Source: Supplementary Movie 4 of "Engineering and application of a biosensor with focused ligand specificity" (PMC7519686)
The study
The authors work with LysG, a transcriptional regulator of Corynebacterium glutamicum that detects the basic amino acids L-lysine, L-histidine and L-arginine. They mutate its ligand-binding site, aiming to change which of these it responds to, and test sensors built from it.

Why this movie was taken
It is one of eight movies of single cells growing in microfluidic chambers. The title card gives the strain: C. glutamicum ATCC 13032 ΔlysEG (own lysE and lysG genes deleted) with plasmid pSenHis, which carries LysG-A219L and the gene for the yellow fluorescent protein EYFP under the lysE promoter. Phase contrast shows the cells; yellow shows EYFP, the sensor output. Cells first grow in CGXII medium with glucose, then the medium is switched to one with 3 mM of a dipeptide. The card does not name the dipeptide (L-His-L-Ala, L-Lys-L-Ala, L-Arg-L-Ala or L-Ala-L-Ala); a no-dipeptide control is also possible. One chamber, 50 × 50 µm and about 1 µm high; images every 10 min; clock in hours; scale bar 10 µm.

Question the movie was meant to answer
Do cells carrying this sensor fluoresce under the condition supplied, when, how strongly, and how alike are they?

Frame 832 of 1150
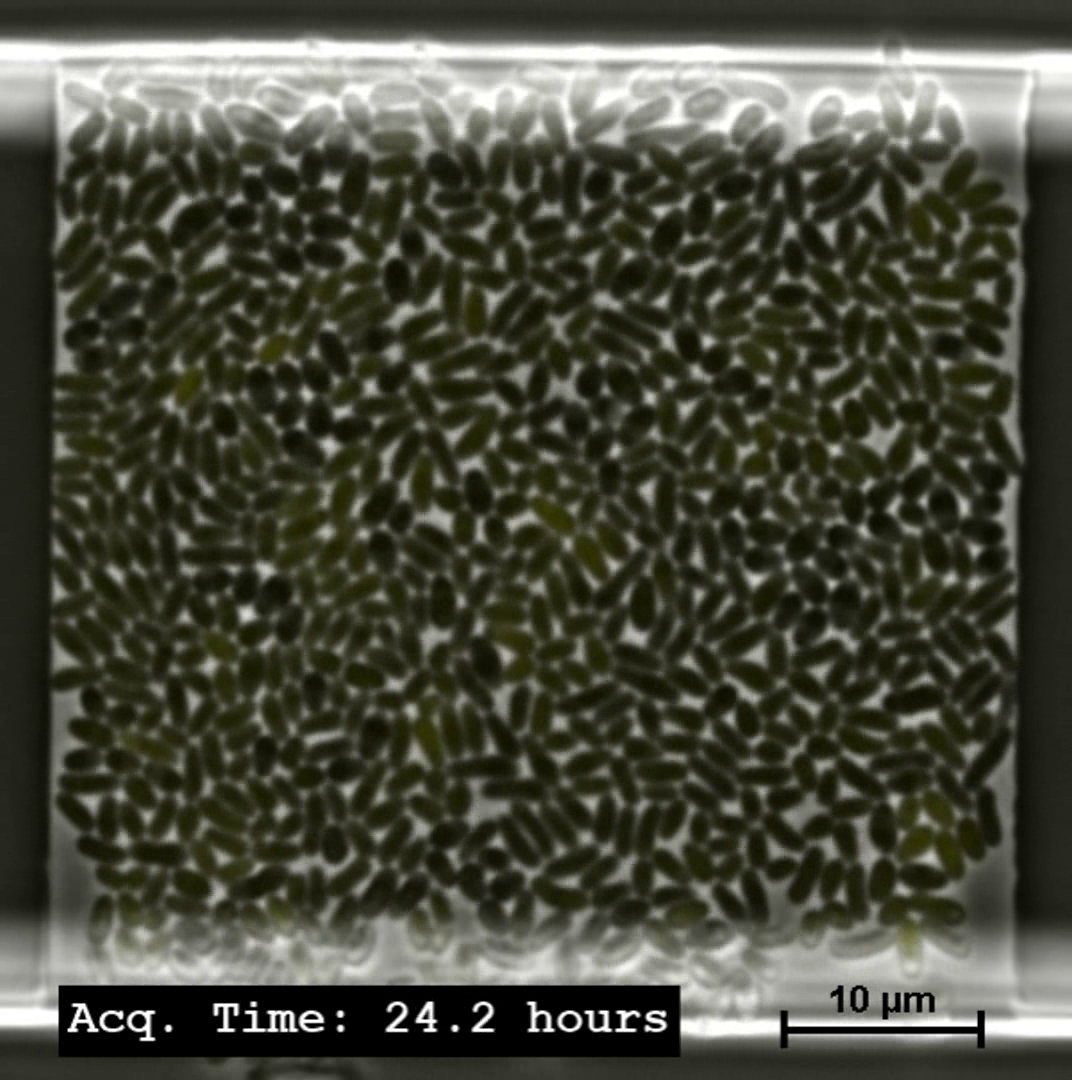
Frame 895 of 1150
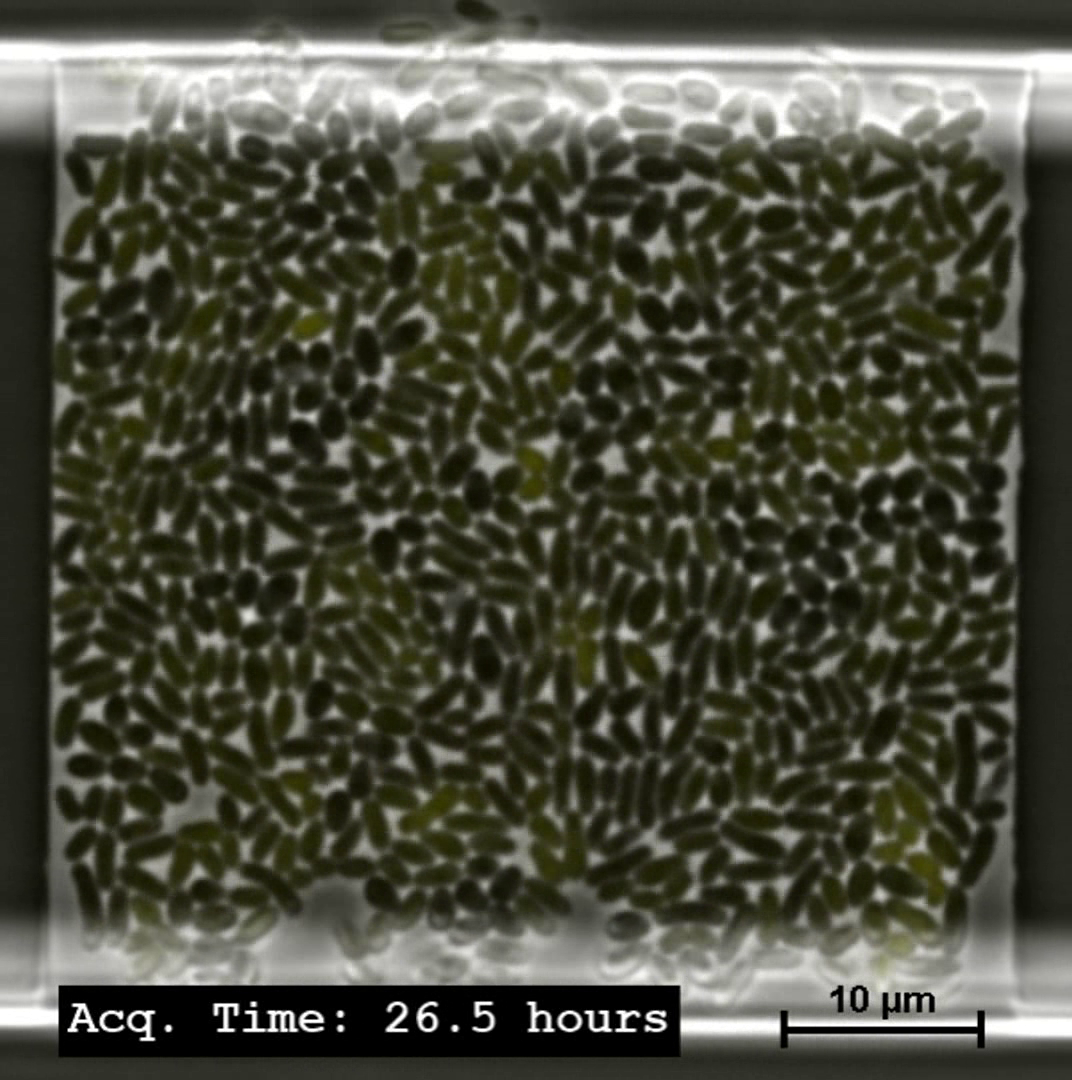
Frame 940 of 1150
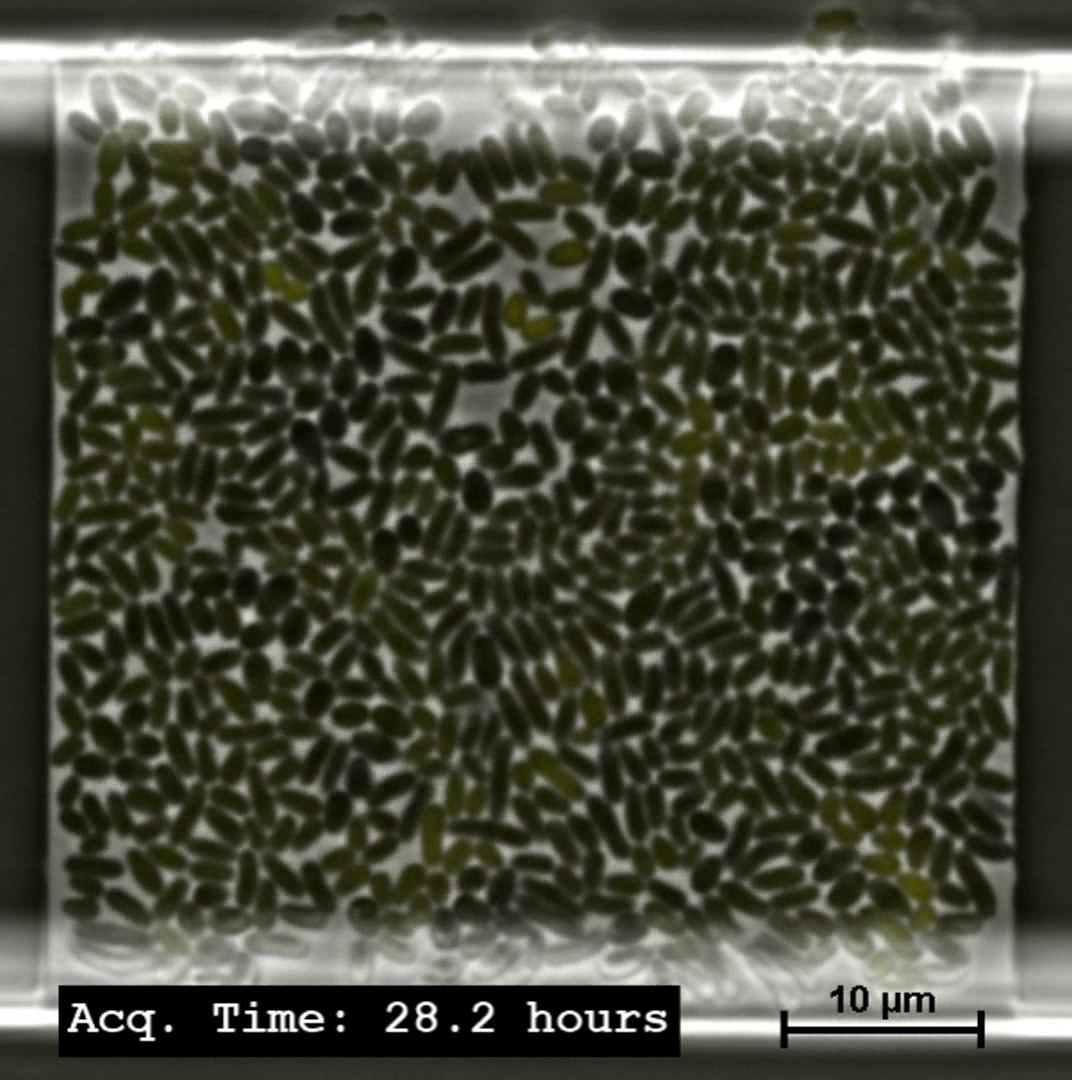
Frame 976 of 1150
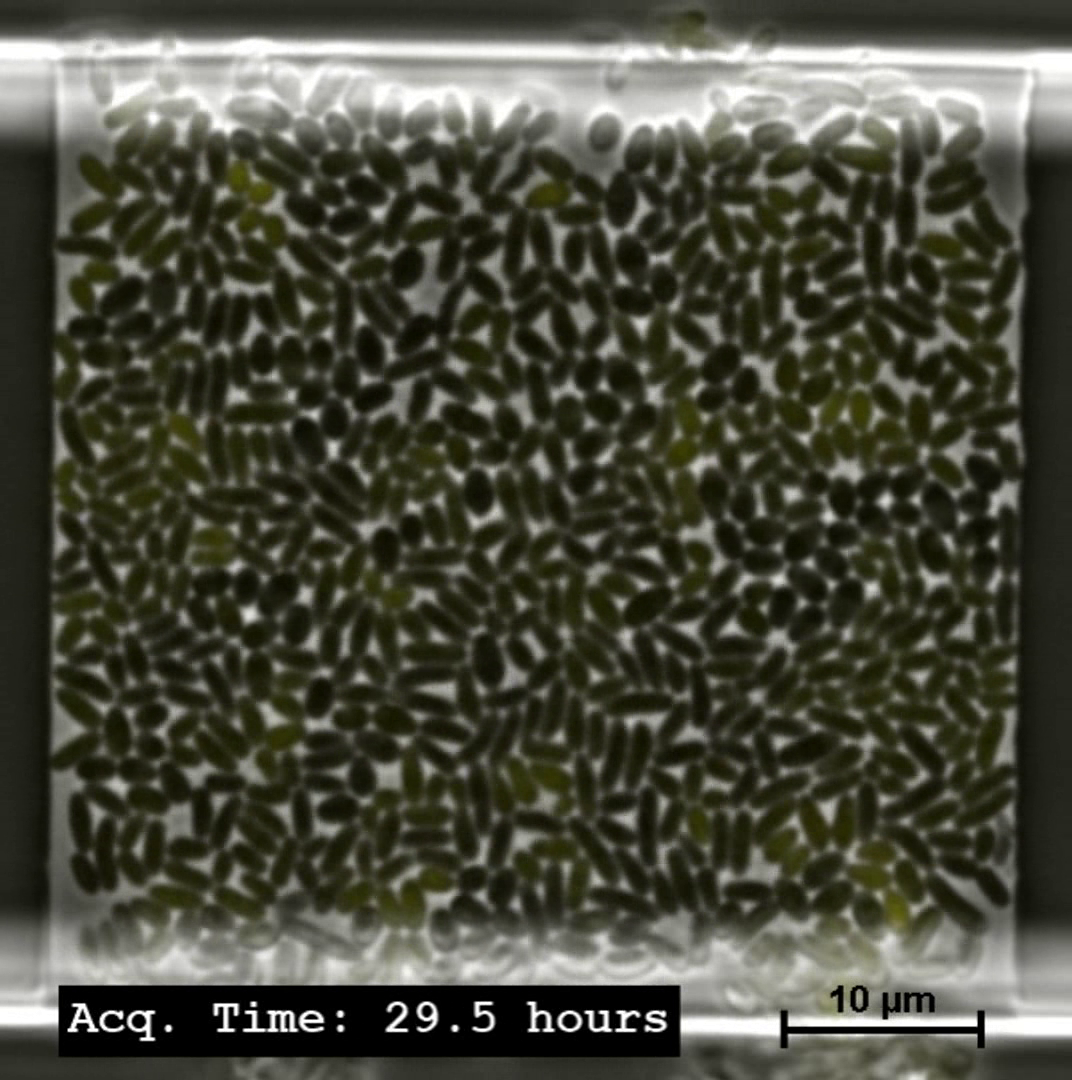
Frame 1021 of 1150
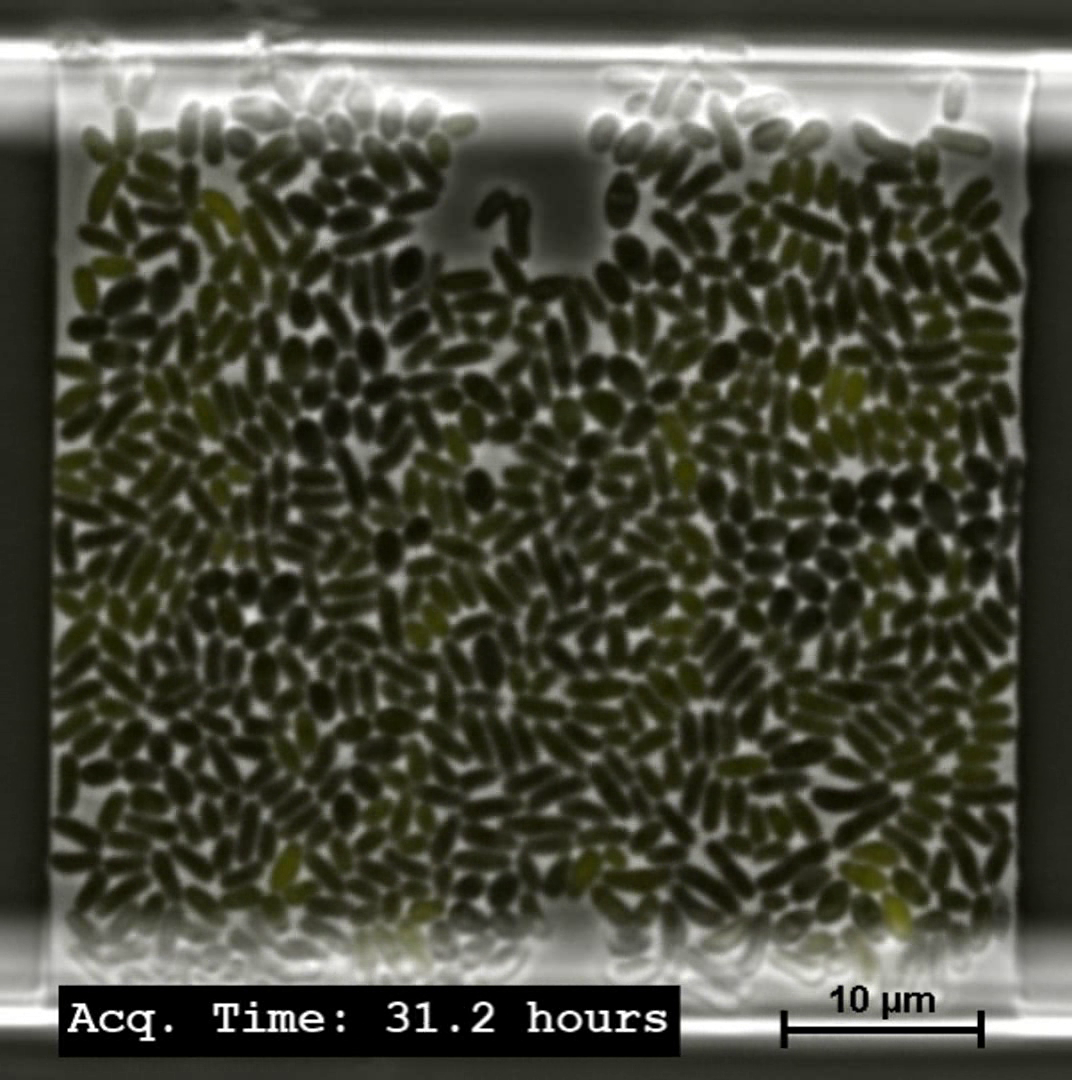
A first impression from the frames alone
The most swollen cells are mostly the dimmest, the reverse of what a ligand-load model predicts. Frames: plump oval cells are mostly dark, while many of the clearly bright cells are rods or short pinched pairs. If swelling follows lysine accumulation and lysine weakly activates A219L, swollen cells should be among the brightest. They also appear to divide less, so they should retain stable EYFP. Inference: they may have stopped transcription or translation early, lost plasmid, diluted EYFP by volume growth, or swollen for a reason unrelated to lysine. A few swollen cells are faintly lit, so the relation is not absolute.

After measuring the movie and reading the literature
Swollen sensor cells stay dimmer than slender neighbours
When bacteria lacking an amino-acid exporter are fed lysine or arginine dipeptides, some cells swell and end up about half as bright per area as slender neighbours, even with a sensor that lysine switches on strongly.

The missing tests come first: no amino-acid measurement, viability dye, second reporter or raw EYFP exists here, and divisions were not scored. The cause is therefore inferred.

What is seen is firm. Before the dipeptide acts, 0 of 491 measured cells exceed 24 px in width; at 36 h, 66 of 476 do. Their mean yellow is about half that of slender cells (6.4 vs 12.3), and about 57 of 66 lie below the population median. Across all cells the link is weak (-0.12 to -0.31), because many slender cells are dim too. Total yellow per cell is about equal or slightly higher in swollen cells, which meets one of the first reader's refuting conditions.

Three of five other movies repeat it: the three with Lys or Arg dipeptide, under either sensor. His-Ala gives at most 2 wide cells, and Ala-Ala has no signal to test. The key comparison is wild-type LysG with Lys-Ala. Lysine activates it strongly, yet 44 of 44 and about 45 of 46 swollen cells are below the median. Dimness therefore does not count against lysine load; the reader's prediction assumed that loaded cells keep making EYFP at full rate.

Tracks suggest slowing rather than a clean stop. Ten swollen cells matched the population at frame 730 (6.6 vs 6.8). By frame 855, 11 tracks had reached 8.5 against 11.8, although their total yellow still rose from 4257 to 7858. From frame 870, 36 of 66 tracked ovals held a flat total, 5621 to 4769, while area rose from 752 to 884 px. In crops they sit in place while rods around them change. Against a plateau everywhere, wide-cell totals rose with time in both Arg-Ala movies, and 5 early pSenLys tracks brightened. Glare from bright neighbours contributes, strongly in pSenLys. Long tracks favour slow-moving cells.

The best account is that a subpopulation of these exporter-less cells swells under Lys or Arg dipeptide, accumulates EYFP more slowly, and dilutes it. Overload is a plausible cause, untested.

The source paper shows these cells without discussing their shape: Fig. 3, two-peaked Arg-Ala histograms in Supplementary Fig. 3, a 'broader distribution' for lysine, and a reviewer reply that arginine harms metabolism and lowers fluorescence. The nearest opened paper, PMC3895001, already describes dark, dormant or dead sensor cells in C. glutamicum chambers. What is left as new is the tie between Lys/Arg-linked swelling and dimness. It is a modest result.

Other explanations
1. Dilution by volume with synthesis continuing: about 20%. For: equal integrated yellow and rising totals to frame 855. Against: flat totals from frame 870 in 36 tracks.
2. Death or leakage of EYFP: about 12%. For: slow fall of the mean (6.6 to 5.1 in main; 71 to 53 in pSenLys). Against: mostly matched by area growth; cells stay phase-dark. Bleaching not excluded.
3. Plasmid loss: about 7%. Against: early tracks equal the population at frame 730 (n=10), and swelling depends on the dipeptide. Glare weakens the first point; kanamycin on chip was not established.
4. Lower dipeptide uptake in swollen cells: about 10%. Against: swelling itself is seen mainly with Lys or Arg dipeptide; uptake not measured.
5. Display, focus or overlay artefact as the whole effect: about 3%. Against: four movies show it.

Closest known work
Nearest opened: PMC3895001 (passages), C. glutamicum L-valine sensor in microfluidic chambers with non-fluorescent cells described as lysed, leaky, dormant/dead or growing non-producers, and an E2-Crimson plasmid marker. Same: dark, in part non-growing cells beside bright ones. Left as new: swelling with Lys or Arg dipeptide in exporter-less cells, tied to dimness under both sensors.
PMC3446293 (passages): pSenLys with dipeptides in wild type, bulk fluorescence at 1.5 h; no swelling in the passages read. PMC4608589 (passages): LysE family as Lys/Arg exporters.
Memory only, not opened: Vrljic et al. 1996 (lysine accumulation and growth stop in lysE mutants). Bellmann et al. 2001 is only listed in a check. PMC10442448, PMC11199691 and PMC9048822 seen only as search openings.

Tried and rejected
First segmentation filled gaps and was discarded. First tracking run gave no output and was repeated. My earlier reading that EYFP content is fixed from about 20 h is withdrawn: totals rose until about frame 855. That ovals show only neighbour glare is unlikely in the main movie, though glare contributes; in pSenLys+Lys-Ala (gaps 45-61, ovals 67-76) it cannot be excluded. A division rate for rods could not be measured.

